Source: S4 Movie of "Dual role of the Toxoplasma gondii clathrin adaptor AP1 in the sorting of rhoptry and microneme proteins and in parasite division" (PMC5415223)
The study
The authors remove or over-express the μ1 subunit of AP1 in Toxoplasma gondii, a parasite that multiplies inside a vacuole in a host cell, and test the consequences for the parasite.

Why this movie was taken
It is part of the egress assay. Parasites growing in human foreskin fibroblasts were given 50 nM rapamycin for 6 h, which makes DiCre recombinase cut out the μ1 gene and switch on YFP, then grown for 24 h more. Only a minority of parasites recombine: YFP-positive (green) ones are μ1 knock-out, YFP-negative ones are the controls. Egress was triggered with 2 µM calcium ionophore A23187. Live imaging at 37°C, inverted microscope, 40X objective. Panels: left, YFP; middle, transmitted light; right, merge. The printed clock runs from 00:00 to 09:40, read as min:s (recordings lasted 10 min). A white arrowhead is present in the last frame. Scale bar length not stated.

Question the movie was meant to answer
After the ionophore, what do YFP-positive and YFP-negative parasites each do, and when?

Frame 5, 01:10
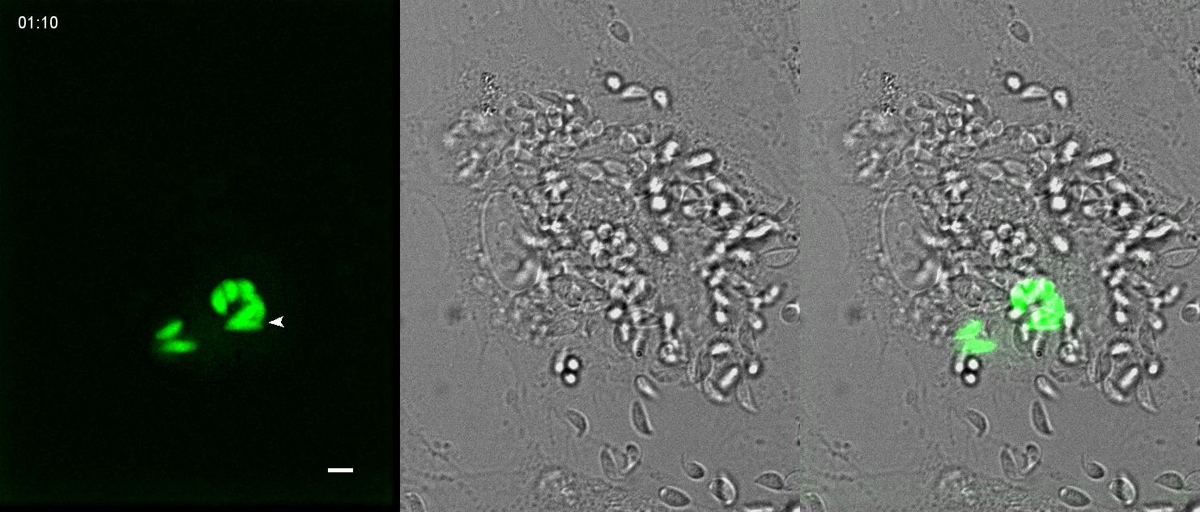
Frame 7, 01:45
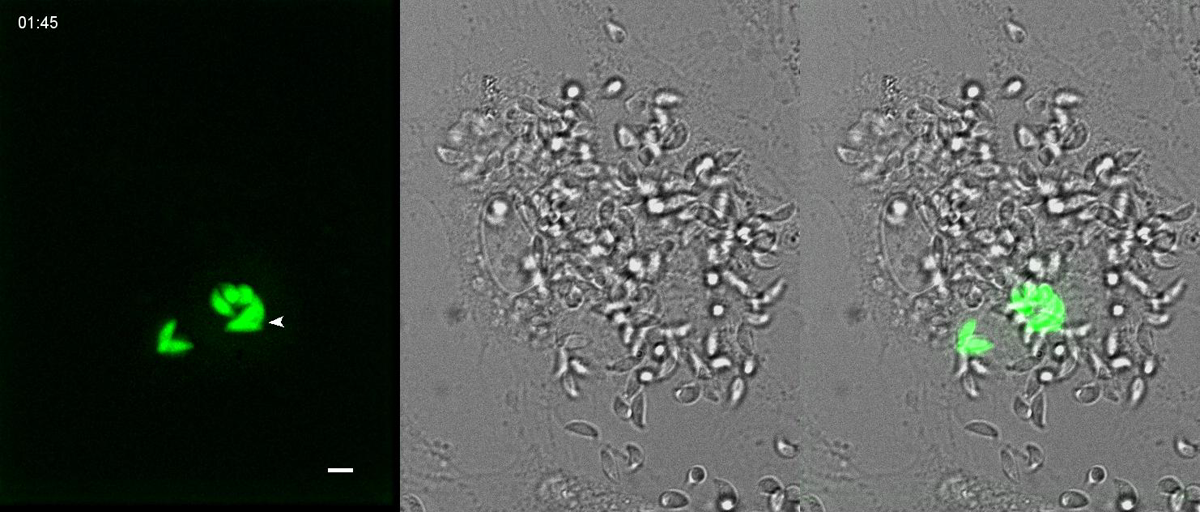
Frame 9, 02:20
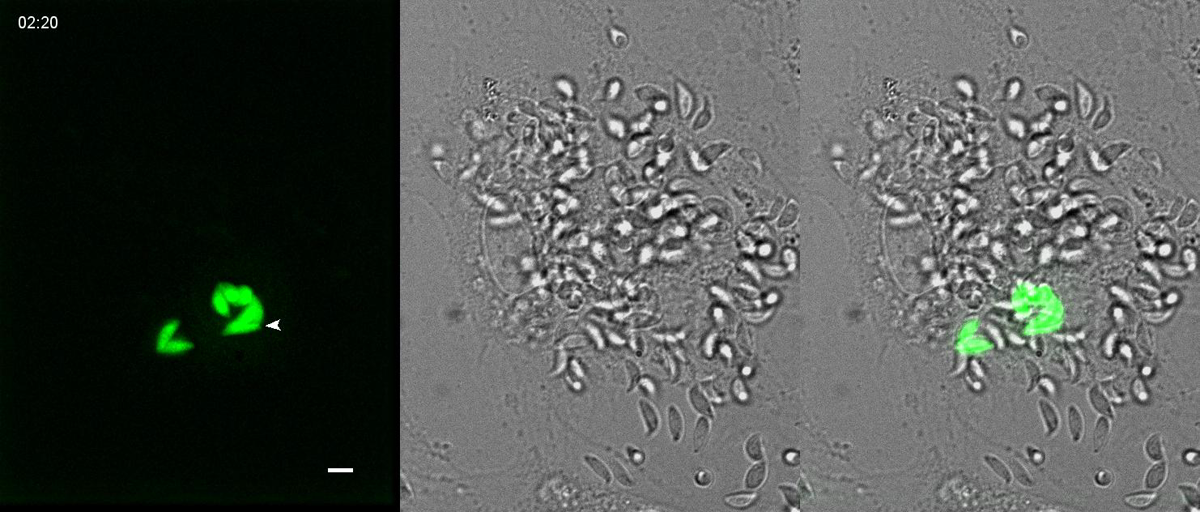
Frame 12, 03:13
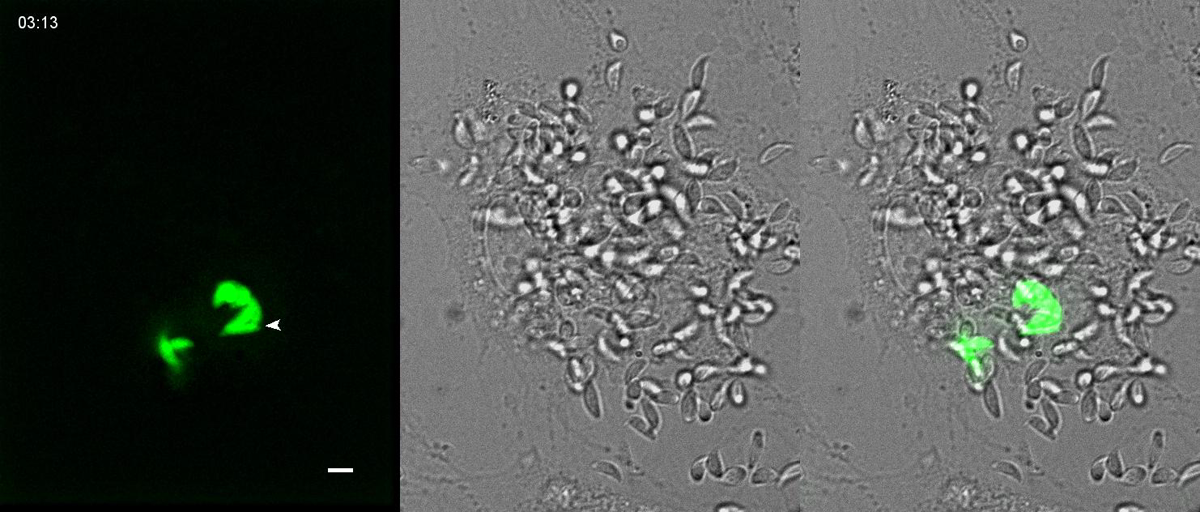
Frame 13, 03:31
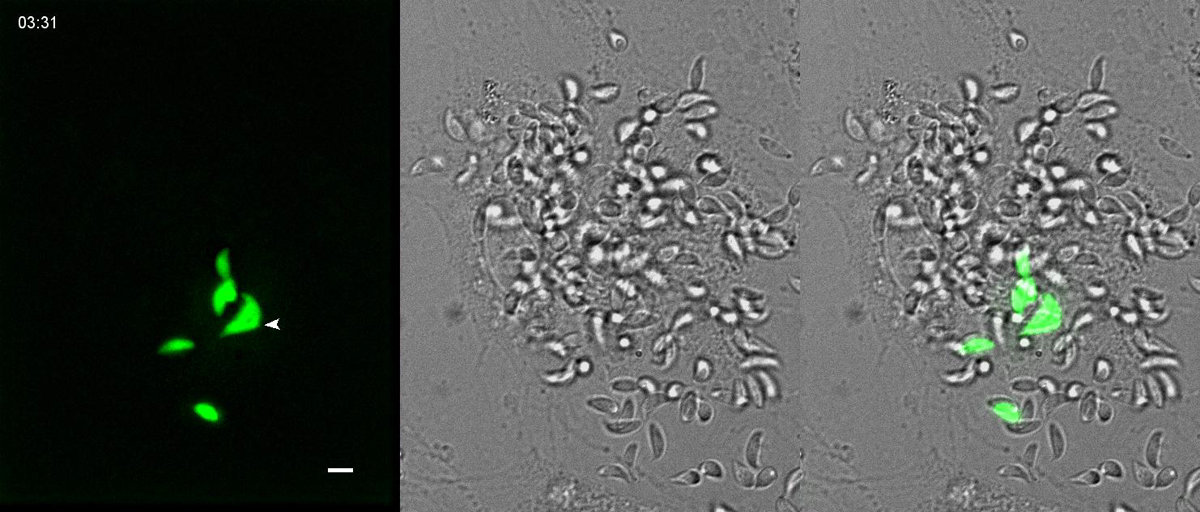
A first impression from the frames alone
Knock-out displacements look like single steps of about one to two body lengths, each followed by arrest. Frames: the pair moves about 1.5 lengths by 01:10 and stops. At 03:31 one of the pair is about two lengths further on, and the slender parasite projects about one length; neither then travels on. From 05:16 to 05:52 another knock-out shifts about one length and settles. Established: a tachyzoite glides by moving bound adhesins from its front to its rear, so one batch of adhesin carries it about one body length. Inference: each step may spend one small adhesin batch that is not replaced, which differs from having no adhesins or no motor. Four events sampled every 17 to 18 s cannot establish a preferred step size.

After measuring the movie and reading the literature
Few mutants hop; only some then stop
In one triggered Toxoplasma vacuole, four parasites lacking AP1-μ1 shifted by about one to two and a half body lengths, but only two then stayed still, one moved twice and kept turning, and a neighbouring unmarked parasite also lay still for five minutes, so the movie does not show a fixed step or an exhausted supply of adhesive.

The comparison this idea most needs failed. I could not show that stillness separates the μ1 knock-outs from the unmarked parasites around them. Mask overlap looked decisive, but the transmitted-light masks score even a paused knock-out as unstable. Patch correlation fails on a knock-out that is plainly still, because neighbours cross it, and empty spots score like controls. One unmarked parasite beside the escapee also keeps its place for about five minutes. Many unmarked cells rearrange by eye, but no rate can be given.

What remains is a description of four green parasites from one vacuole. A pair shifts about two body lengths and halts by frame 6. A slender cell projects about one length in frame 13, and another crosses about one length in frames 18-21. With drift removed, the left member of the pair and the slender cell then stay within a tenth of a length (YFP overlap medians 0.92 and 0.94). That is two of four.

The other two do not arrest. The second member of the pair moves again about two minutes later, by 2.5 lengths, blurred along its own axis. It pauses, then turns and shifts from frame 22 to the end, accumulating 269 degrees of rotation and 2.6 lengths of path. The crossing cell appears to pivot.

No common step emerges: the moves are about 1, 1, 2 and 2.5 lengths. At published average speeds a parasite covers about two lengths between frames, so the sampling could produce this scale by itself. A single unreplaced batch of adhesin is a poor fit to a cell that moves twice and keeps turning, and no adhesin was imaged.

The best reading is irregular, brief movement out of a tethered clump, perhaps less persistent because micronemes are abnormal. The movement is seen; the cause, and whether genotype matters at all, are untested.

The source paper reports escape of some parasites and tethering of others, and plots the percentage of egressed vacuoles in Fig 5E. The other figures opened (Figs 4, 8, 9, 10, S6, S10) show location and structure, not movement after egress. The nearest published pattern is the myosin A knock-out, which stops after about 14 µm for minutes and then resumes. MIC2 and Pcr2 mutants give related patterns. All that is new is four cells of another mutant, so interest is low. Fast imaging of isolated knock-outs and controls would be needed.

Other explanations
(a) One unreplaced adhesin batch per step, about 3%. For: MIC2 kept only apically. Against: distances about 1, 1, 2 and 2.5 lengths; 1 of 4 moves in two episodes about 2 min apart and then keeps turning. At published average speeds of 0.7-0.9 µm/s, 17.6 s allows 12-16 µm, about two lengths, so the sampling alone could yield this scale. Repeated delayed batches are untested.
(b) Tethering or debris alone, about 15%. For: the authors' reading; the clump stays joined. Against: the left cell is separate and still stops.
(c) Ordinary stopping, not a mutant effect, about 20%. For: an unmarked parasite still for about 5 min; wild-type 3D displacement averages only about 17 µm. Against: many unmarked cells rearrange by eye.
(d) Pushing or dragging by neighbours, about 7% as main cause, possible for single events. For: unmarked cells adjoin the moves and one lies just ahead in frame 12. Against: axial motion of the moving cell. Not testable at this rate.
(e) Undersampling contributes to all of these.

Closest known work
Nearest, opened in passages: PMC3954763. myoA knock-outs move a short distance, usually stop after about 14 µm (about two lengths) for several minutes, then make another semicircle. Same: short run, long pause, sometimes a second run. Differs: motor gene, tracked on a substrate, 20 cells. It shows such a pattern arising from a motor rather than an adhesin mutation. PMC5473411, opened in passages: mic2 knock-outs lyse vacuoles but often stay; displacement 9.5 against 16.7 µm, same maximum speed. PMC9436145, opened in passages: Pcr2 knock-outs move spasmodically after A23187 with normal MIC2 secretion. PMC5242020, opened in passages: myoA knock-out displacement in 3D does not exceed about one length. PMC5415223 (source, opened): tethering and partial escape. PMC10629828 seen only as a search opening. Left as new: only the description of 4 AP1-μ1 knock-outs in one vacuole, without a validated control comparison. No such report for this mutant appeared in 6 searches.

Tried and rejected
Mask-overlap contrast between knock-outs and controls: withdrawn, since the transmitted-light masks fail on a paused knock-out. Patch-correlation contrast: withdrawn, since it fails on a still knock-out crossed by neighbours and empty spots score like controls. Control run lengths: cells cannot be linked. Downward creep of still cells: drift. A first long script returned nothing. Preferred step size: not tested, four displacements in four cells. The earlier statements that most movers stop and that controls at the site generally keep moving are dropped.

